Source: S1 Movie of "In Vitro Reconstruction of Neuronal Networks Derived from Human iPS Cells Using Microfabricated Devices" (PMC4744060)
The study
The authors differentiate human iPS cells (line 201B7) into peripheral neurons, central neurons and cardiac cells, and grow pairs of these cell types in a two-compartment PDMS chamber joined by microtunnels, to study connections between them.

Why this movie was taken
It is part of checking the cardiac differentiation before any co-culture with neurons. iPS cells were grown as floating aggregates (embryoid bodies), treated with the GSK-3β inhibitor CHIR99021 on day 0 for 24 h, then with IWR-1 from day 3 to day 5, and kept in RPMI-1640 with B27 from day 7. The aggregates are filmed on day 16, without neurons. It is a single transmitted-light view with no fluorescent marker described; the large rounded or lobed dark masses are the cell aggregates. The picture covers 1.78 mm × 1 mm, between black bars above and below. It was captured in real time; the frame interval is not stated, and no clock or scale bar is printed.

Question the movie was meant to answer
Do the differentiated aggregates show any movement of their own, and if so, where and with what timing?

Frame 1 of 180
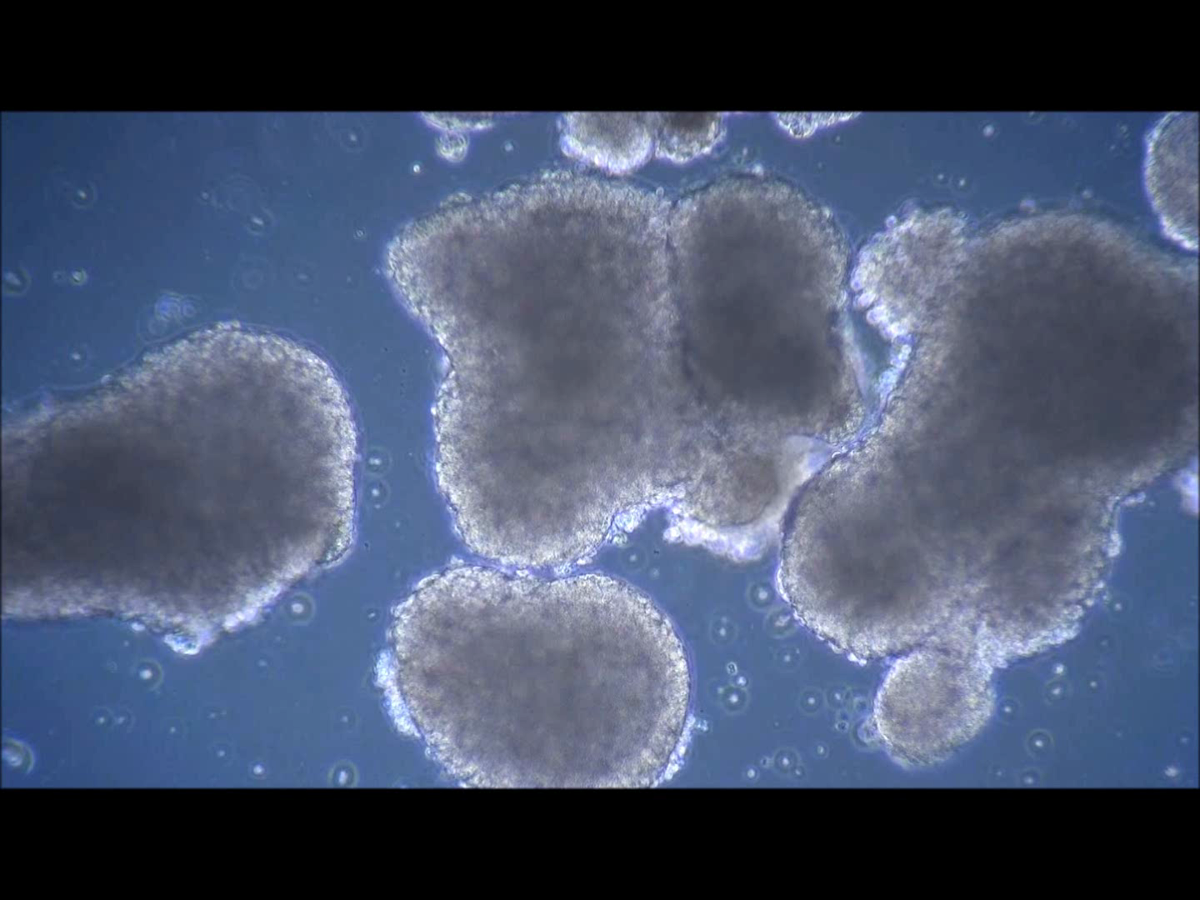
These aggregates are human iPS cells pushed toward heart muscle by timed Wnt control. Inhibiting GSK-3β with CHIR99021 stabilises β-catenin and favours mesoderm; IWR-1 then stabilises axin and damps Wnt signalling, which in other pluripotent cultures steers that mesoderm toward cardiomyocytes [PMC4264033]. Such cells fire spontaneously because their immature membranes drift to threshold. Calcium entry then triggers release from internal stores, sarcomeres shorten, and gap junctions pass the excitation on, so a connected patch contracts together. Day 16 is late enough for beating, and the film asks which aggregates, or which parts of them, move and with what rhythm.

At this moment the cells form compact tissues, from a satellite bud under 200 µm across to lobed masses well over half a millimetre. The central mass has a seam between two lobes, suggesting that separate embryoid bodies have adhered and partly fused; whether they are electrically coupled is unknown. Their interiors are dark because thick tissue blocks light, which does not by itself indicate dead cores. Rounded cells along the ragged margins are probably loosely attached or shed. One frame cannot reveal cell identity, nor whether any mass is at rest or already shortened.

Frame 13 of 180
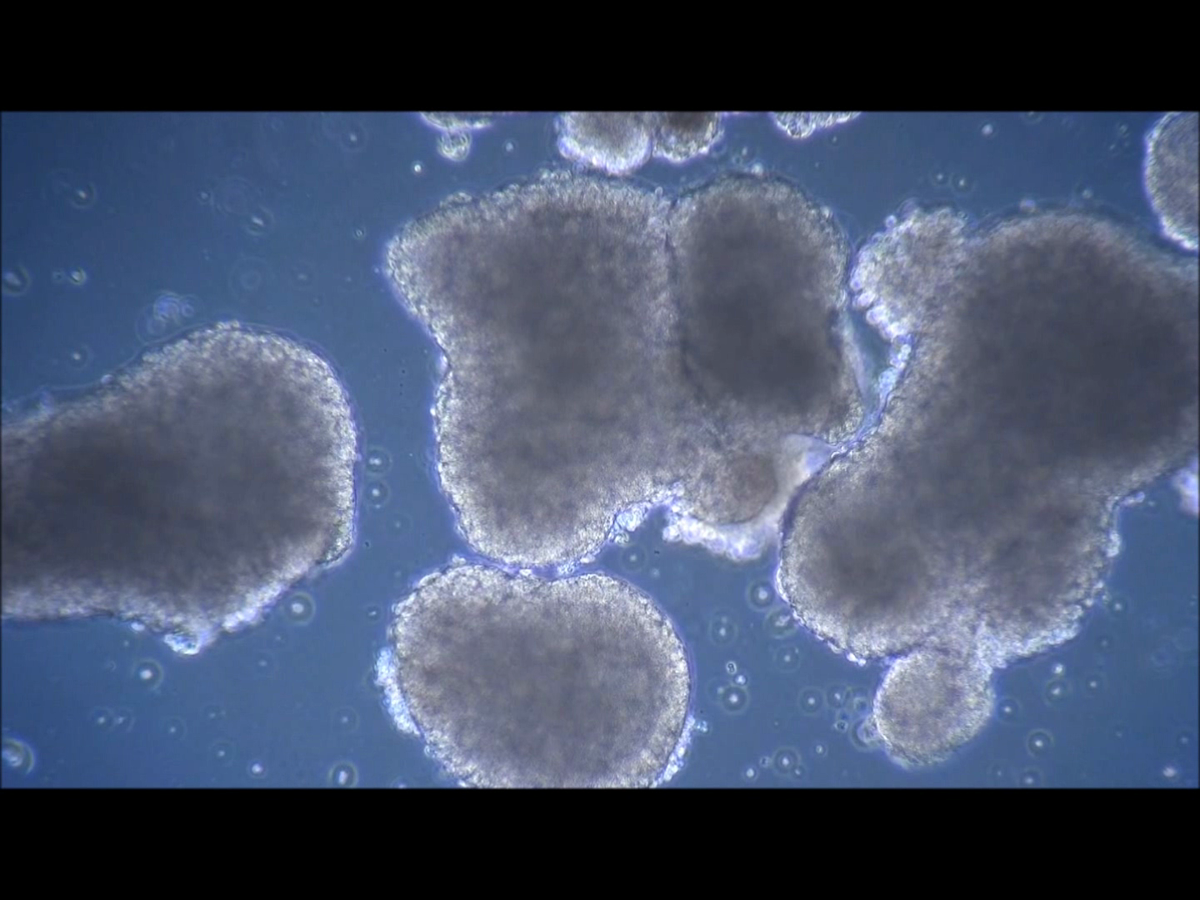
The central mass is relaxing from a contraction that must have begun before the film opened. The image is held unchanged for the first eight frames; once it runs, the lower margin draws back about 4 to 5 µm by frame 13, away from the clipped aggregate, while the basal lobe rises 2 to 3 µm toward the main body. The retreat is fastest at first and then slows. That is how muscle tissue behaves when calcium is pumped back into stores, cross-bridges release and stretched cells and matrix recoil. The rounded aggregate below turns slightly where it touches the mass, so it is probably being rolled passively.

A group of aggregates at the upper border contracts separately. It is already displaced when the image starts to run, then moves 2 to 3 µm farther and holds, and a small rounded body beside it is drawn the same few micrometres toward it. The group moves outward while the central mass relaxes, so the two are in opposite phases. The clipped aggregate and the large mass with the satellite bud are quiet. Particles in the medium hold their places, so the whole field is not shifting.

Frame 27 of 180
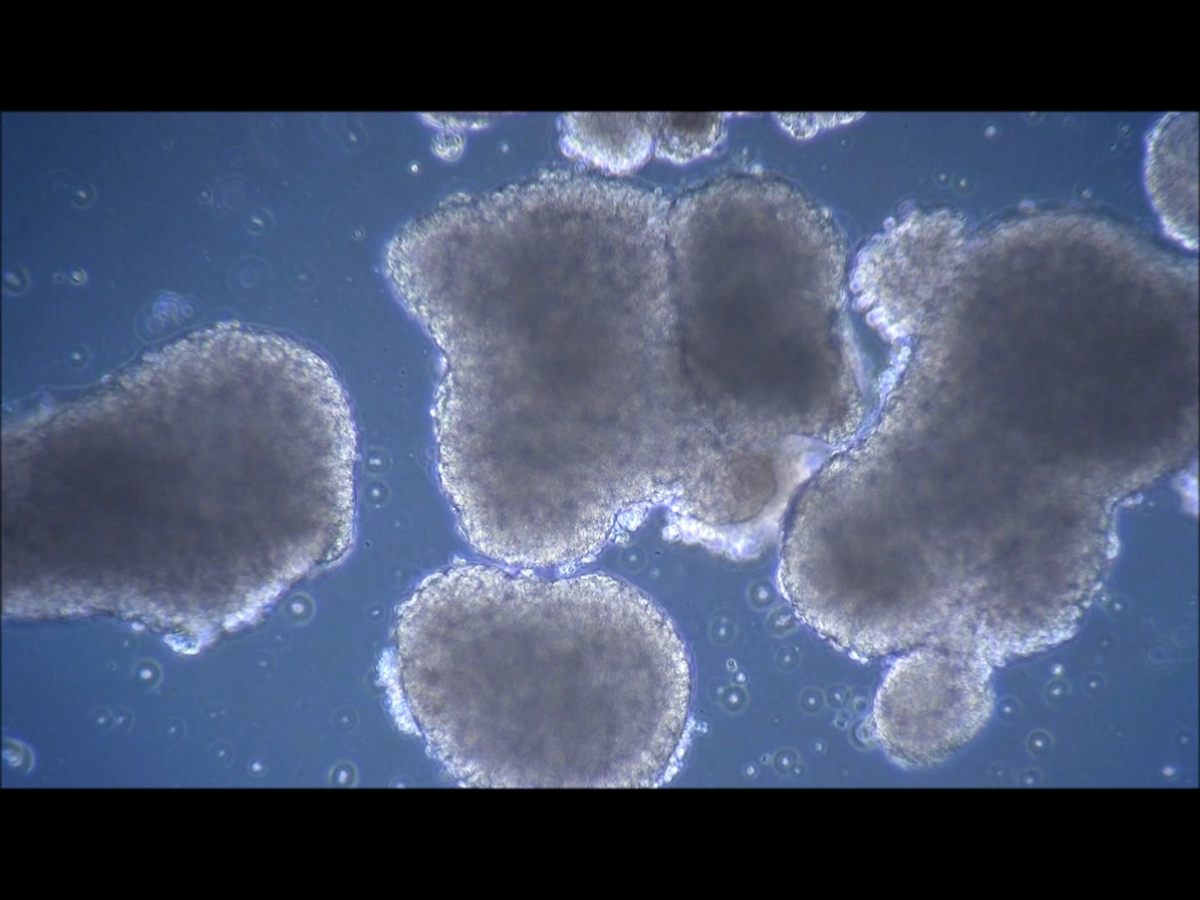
The large mass with the satellite bud begins a contraction at frame 26. Its lower arm narrows: the inner rim moves 3 to 5 µm inward by frame 27 and the opposite, outer rim about 3 µm the other way. Two rims closing on each other cannot be drift of the mass, so cardiomyocytes inside this arm are probably shortening. The side lobe follows about one frame later, dipping 2.4 µm toward the arm, which fits either a tug through the tissue or excitation spreading along it.

The rounded aggregate also twitches at frame 26: its outer margin moves 1 to 2 µm inward. It is separated from the large mass by open medium, and the central mass between them moves less than 1 µm, so this shared timing does not show a connection.

Before these beats, the central mass finishes relaxing at a slowing pace. The upper-border group recoils, and its small rounded body glides back about 7 µm, completing an out-and-back stroke. The clipped aggregate stays at rest.

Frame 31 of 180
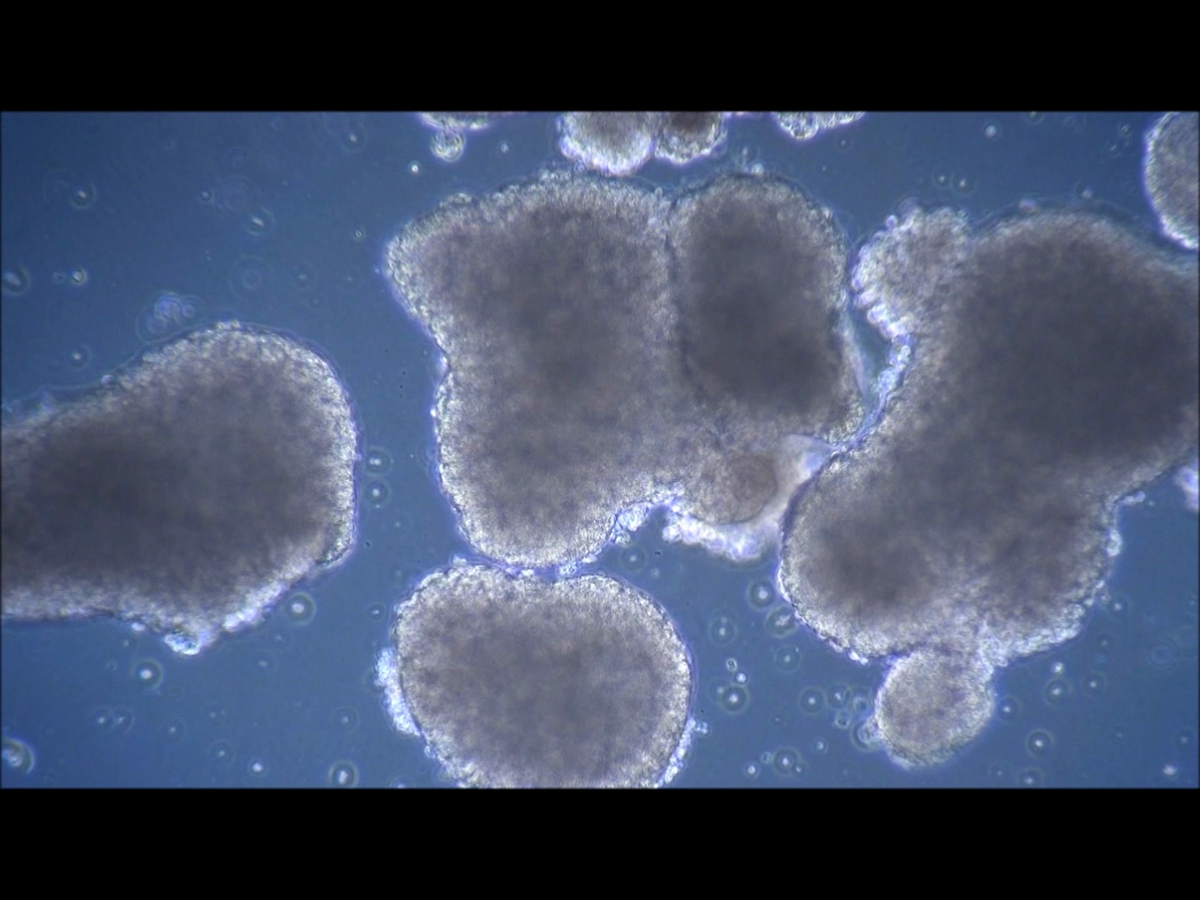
The large mass with the satellite bud reaches the first peak of its contraction and enters a second phase. The lower arm is narrowest around frames 28 and 29, its inner rim about 5 µm inside its rest position, and then starts to give way. The side lobe stops dipping toward the arm and by frame 31 has swung nearly 3 µm the opposite way, toward the upper end of the mass. The outer rim likewise reverses its inward move. A pull that changes direction within a few frames suggests that two regions shorten in turn, the lower arm first and the dark upper body after it. Elastic rebound from the first pull could add to the swing.

The rounded aggregate's twitch peaks near frame 28, under 3 µm at its margin, and then subsides, so a small patch of muscle in it is probably active too. The central mass and the clipped aggregate stay at rest, as do the particles around them, so each movement belongs to its own aggregate.

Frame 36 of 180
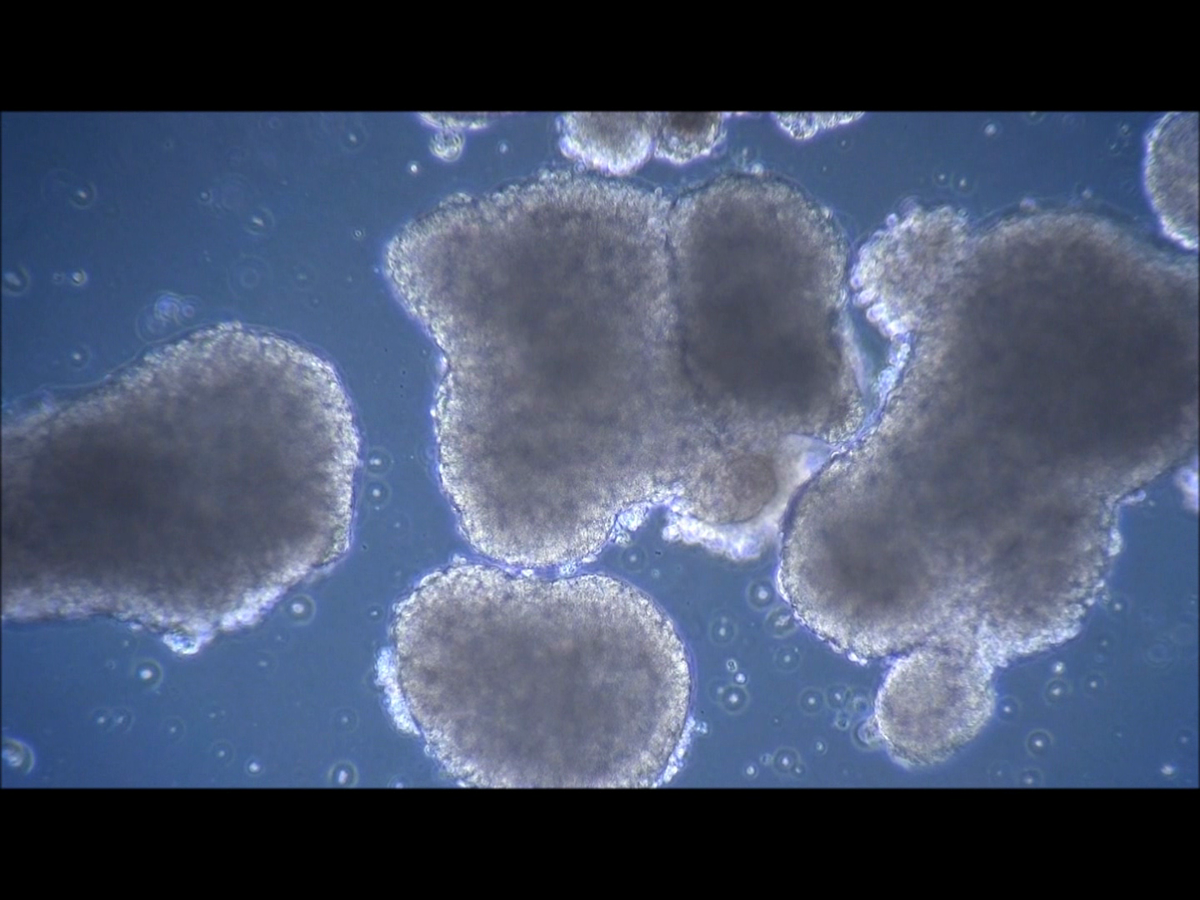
The clipped aggregate contracts abruptly. From frame 34 its blunt free end sweeps along its own margin toward the debris-bearing lower edge, 7 to 8 µm by frame 36, while the lower corner first pulls inward by almost 4 µm. The visible end turns in a swirl before it has moved much outward. The particles just beyond it stay almost still. Cardiomyocytes shortening along one side, in the visible tissue or in the part beyond the field edge, would twist the end in this way.

The large mass with the bud peaks in its second phase near frame 34. Its side lobe stands about 5 µm toward the upper end, and the outer rim and bud are drawn 3 to 4 µm the same way. By frame 36 all of these are recoiling, as expected when calcium falls and cross-bridges release. This makes a full contraction and the start of its relaxation, beginning eight frames before the clipped aggregate's. The central mass stays at rest, so the two neighbours on either side of it are not visibly passing a beat through it.

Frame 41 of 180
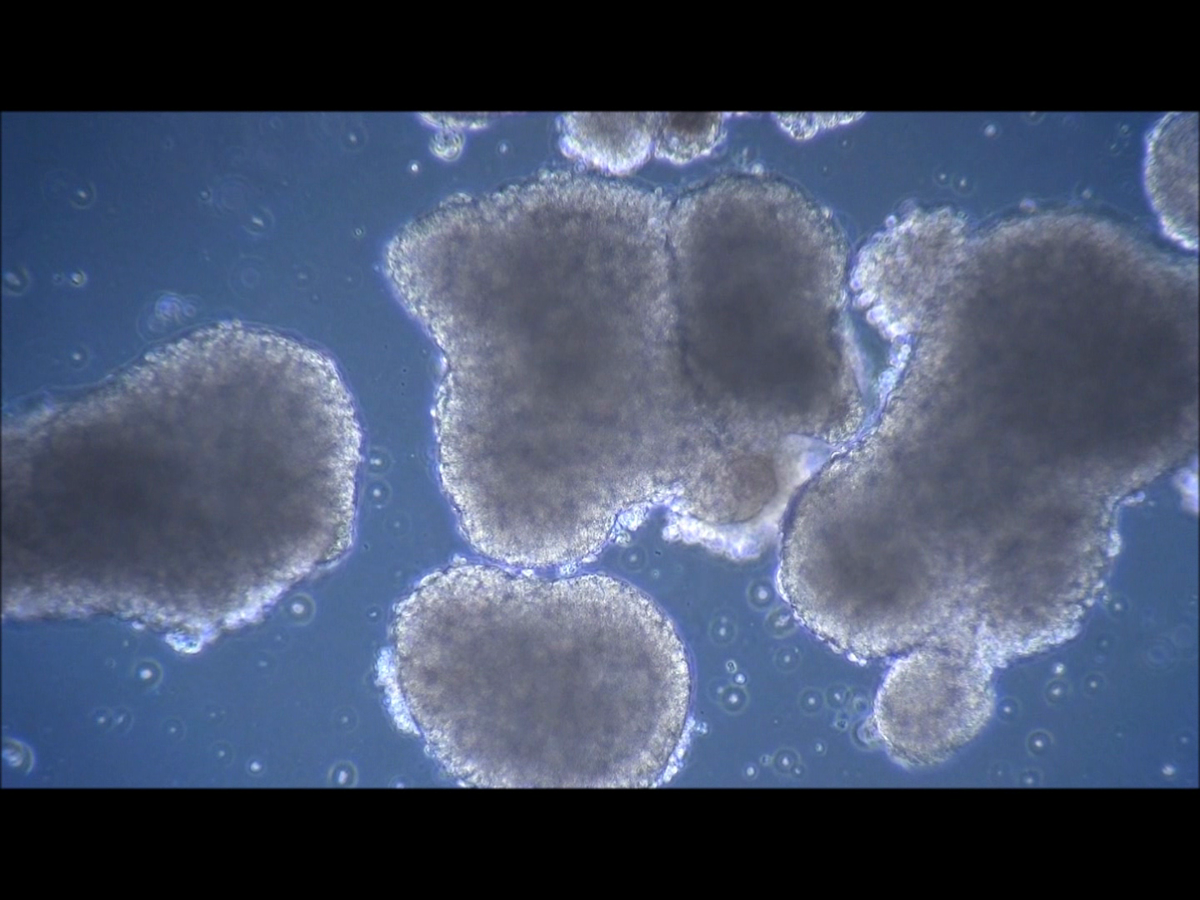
The clipped aggregate passes from twisting to pushing outward. The sweep along its margin has largely reversed, from 7 to 8 µm down to about 2 µm, while the free end now stands nearly 4 µm farther out than at rest and the upper flank about 3 µm. The debris on the lower edge, first drawn inward, has also moved outward. Margin, flank and paler interior therefore move as one body. The early rotation and later extension could come from two muscle regions firing in turn, or from one patch whose pull is redistributed as part of the tissue begins to relax. Slow settling would not reverse one component while another grows. The closest particles move by less than 1 µm.

The large mass with the bud completes most of its relaxation: by frame 41 its side lobe is within half a micrometre of rest and its rims within about 1 µm. Its whole visible contraction took roughly fifteen frames. The rounded aggregate and the central mass are quiet.

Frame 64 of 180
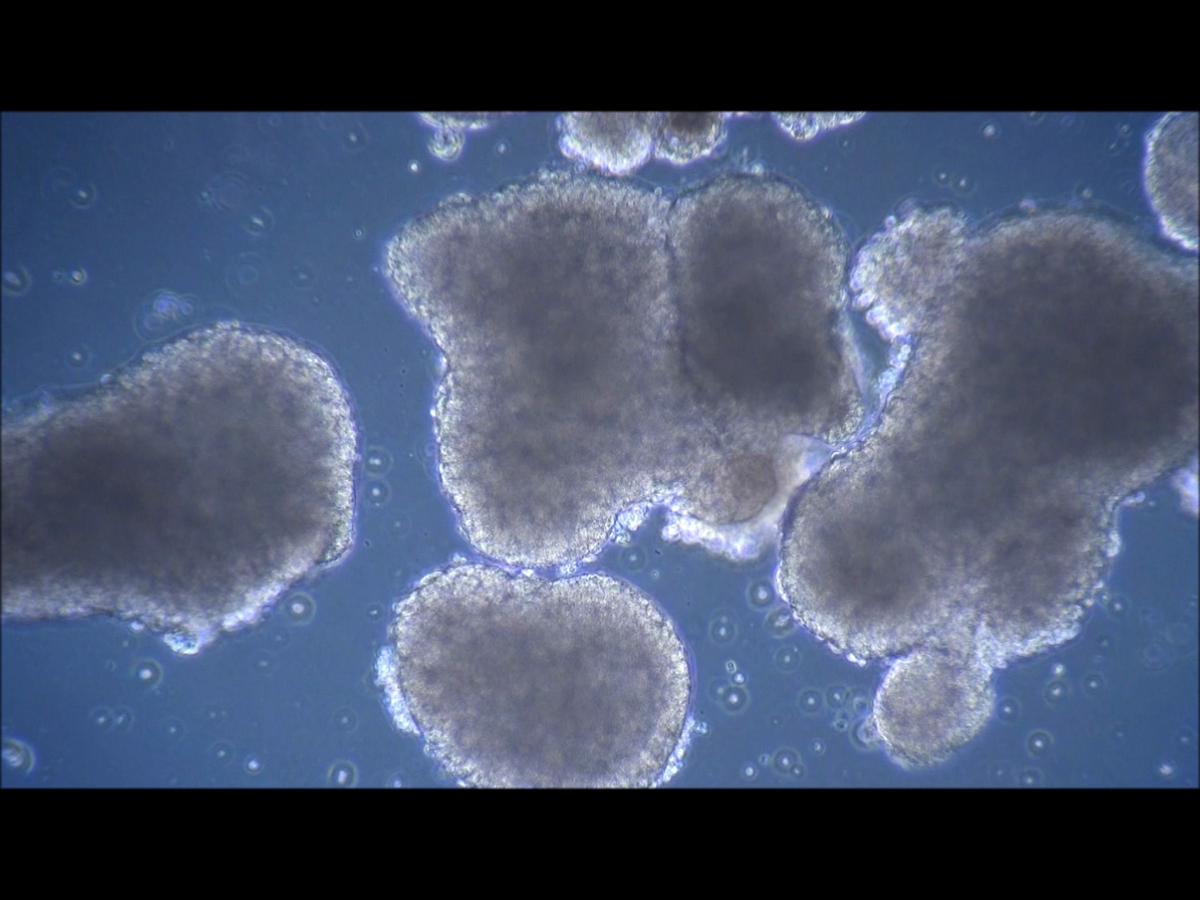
The clipped aggregate relaxes and then rests. Its free end drops back from nearly 4 µm outward to about 1.5 µm by frame 44 and reaches its resting place near frame 52, with the upper flank and lower-edge debris returning too. A rapid stroke followed by a slowing return is what heart muscle produces: calcium release is quick, while its removal, cross-bridge detachment and the recoil of thick passive tissue take longer. The complete excursion, from the first twist to rest, spans under twenty frames and makes one full beat. Its full return argues against rocking or drift, which would have no reason to end where it began.

The large mass with the bud loses the last micrometre of displacement and also rests. All the visible aggregates are now in diastole together, with pacemaking cells presumably drifting back toward threshold. Two of them have beaten within this stretch of film, eight frames apart at onset; only a second cycle can tell whether that offset is fixed.

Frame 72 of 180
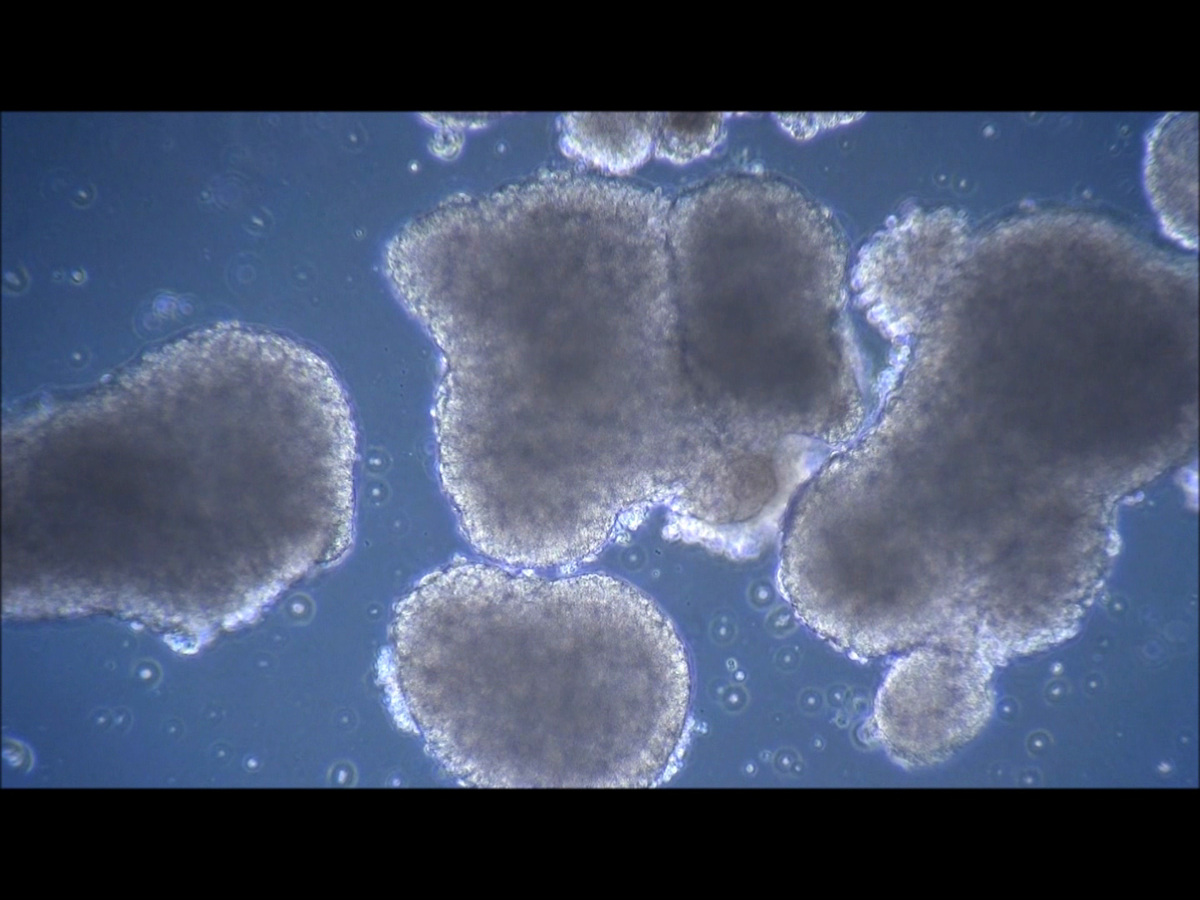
The large mass with the satellite bud beats again, starting at frame 67, 41 frames after its first onset. The same sequence replays: the lower arm narrows first, its inner rim moving in by nearly 5 µm at frame 70 while the outer rim comes inward about 3 µm; the side lobe dips 2 µm toward the arm at frame 68, then swings the other way and by frame 72 is nearly 3 µm toward the upper end. The bud is carried only 1 to 2 µm, so it behaves mostly as passive tissue.

A return to rest followed by the same movement in the same places is strong evidence for spontaneous contraction by heart muscle. The repeated order, lower arm before side lobe and upper body, suggests that excitation starts in or near the arm each time, though a wave of tension through soft tissue would look similar without a voltage or calcium signal. The clipped aggregate does not move with it, so the eight-frame offset seen in the first cycle was not a fixed link. The rounded aggregate and the central mass also rest.

